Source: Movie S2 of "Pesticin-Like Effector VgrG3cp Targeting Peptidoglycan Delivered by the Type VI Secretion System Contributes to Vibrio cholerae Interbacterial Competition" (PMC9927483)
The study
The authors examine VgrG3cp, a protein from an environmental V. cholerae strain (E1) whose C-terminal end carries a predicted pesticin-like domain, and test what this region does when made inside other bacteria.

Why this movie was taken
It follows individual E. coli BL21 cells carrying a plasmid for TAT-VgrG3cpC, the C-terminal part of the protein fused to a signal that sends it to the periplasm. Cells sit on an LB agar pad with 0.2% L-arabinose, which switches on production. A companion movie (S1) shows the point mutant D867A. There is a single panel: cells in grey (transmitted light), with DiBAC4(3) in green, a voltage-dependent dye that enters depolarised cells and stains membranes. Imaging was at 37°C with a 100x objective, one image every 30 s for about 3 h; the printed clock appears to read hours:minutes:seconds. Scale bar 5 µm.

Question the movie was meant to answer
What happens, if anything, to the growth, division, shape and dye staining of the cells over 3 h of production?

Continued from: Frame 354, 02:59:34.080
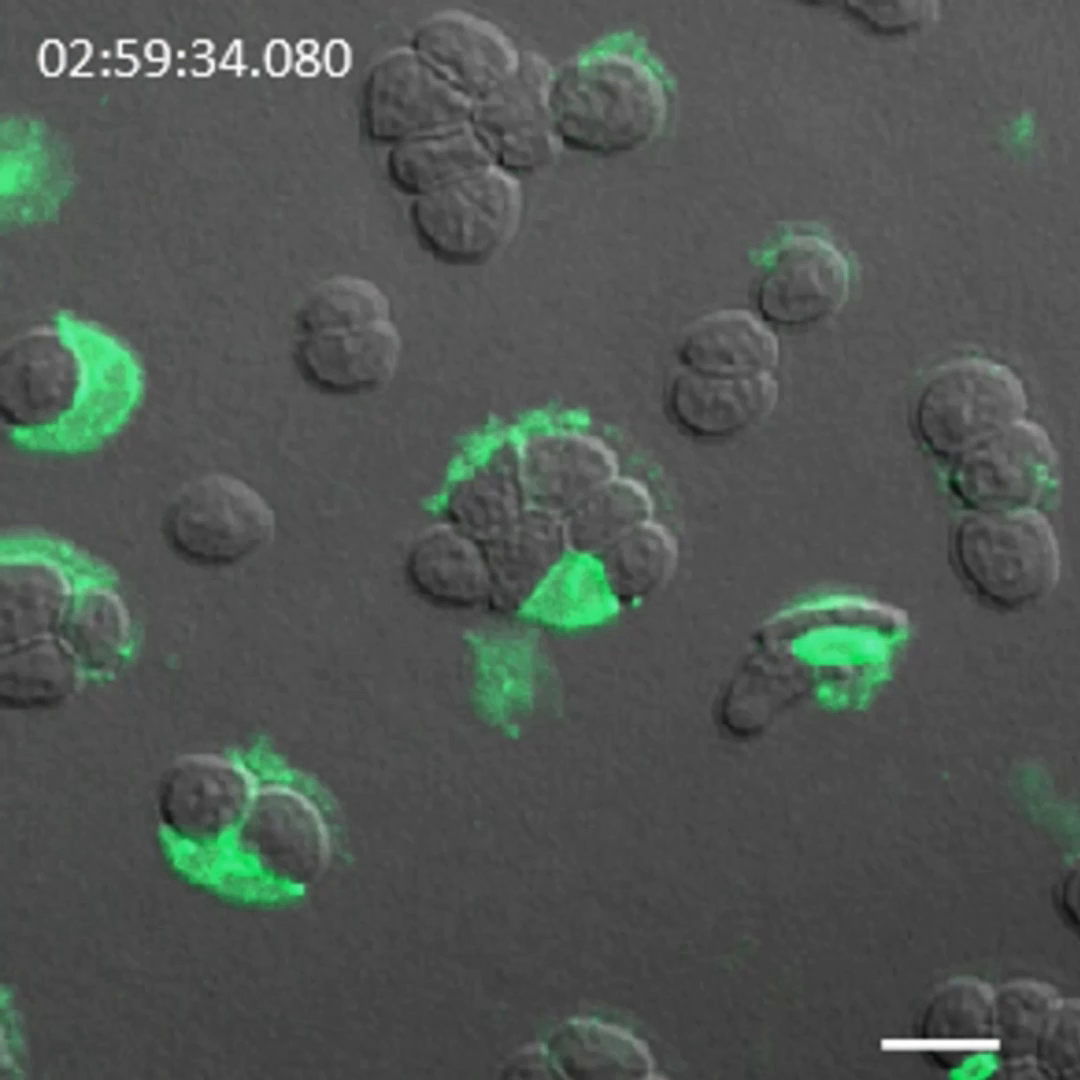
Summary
The *E. coli* wall normally holds a rod against turgor, while the energised inner membrane excludes DiBAC4(3). Arabinose drives production of VgrG3cpC, directed to the periplasm where the wall lies. Most cells are already round at clock zero, and the remaining narrow ones mostly widen within 15 to 30 min. Growth looks slight from note to note but adds up: many surviving spheres go from about 2 µm to roughly 4 µm across by 2:59:34, mostly unstained. No tracked pair separates. Against this slow expansion, individual cells fail abruptly, each within 30 s to 1 min: at 4:01–4:31, 32:30–33:00, 47:31–48:01, 1:02:31–1:03:31, 1:18:31–1:19:31, 1:29:30–1:30:00, 2:24:34–2:25:05, 2:32:34–2:33:34 and 2:49:34–2:50:34. Relief disappears and dye binds the remnant. One rod differs: it loses relief at about 2:04–2:06 and stains gradually over some 10 min, keeping its shape. This fits a wall too weak to direct shape but able to hold turgor for a while. Glycan cutting is inferred, not seen.

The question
During production, cells lose or lack rod shape, enlarge as spheres, do not complete visible division, and stay dye-free until some lyse one by one. The movie answers this clearly as description: compare 0, 32:00, 1:44:04 and 2:59:34 for shape, size and pairing. Frames at 4:31, 1:03:31, 1:30:00 and 2:33:34 show failure and staining. Alone it answers only partly what VgrG3cpC causes, because most rounding precedes filming. The companion movies help: D867A cells (S1) stay rods for 3 h, many divide about once, mostly in the first hour, and few stain; a wild-type cell in S3 turns from rod to near-sphere within 12.5 min. That ties shape loss to D867, provided both proteins are made and exported equally. Dye does not fill cells before lysis, so depolarisation looks like a consequence of rupture. Changes in image contrast, and a 7 min pause before 1:38:05, make small dye changes unreliable. Cells drifting in and out prevent a firm death rate, and new constrictions inside crowded clusters cannot be excluded.

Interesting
1. The two lower-left survivors exclude dye for about 100 min after the cell between them lyses. Failure may depend on each cell's own wall, with released contents harmless to intact neighbours. Confidence is fairly high for survival, moderate for the cause. Test: mix producers with differently labelled non-producers and score lysis by contact.

2. Spheres widen 1.5- to 2-fold while unstained, resembling wall-deficient growth. They may still insert peptidoglycan or rely on the outer membrane; *E. coli* L-forms lyse when their outer membrane is disrupted (PMC7991099). Growth is clear; the mechanism is a guess. Test: fluorescent D-amino acids, FtsZ and outer-membrane labels, and osmotic shifts.

3. In the mixed cluster, one rod stains slowly yet keeps its form, and a narrow cell is still unrounded and unstained at 2:59:34. They may have made less toxin, exported it poorly, or been inactive from the start. Stained cells in the D867A movie also keep their rod form, so this rod may have died with its wall largely intact. Confidence is low. Test: a co-transcribed expression reporter, a TAT-export reporter and a viability dye in the same cells.

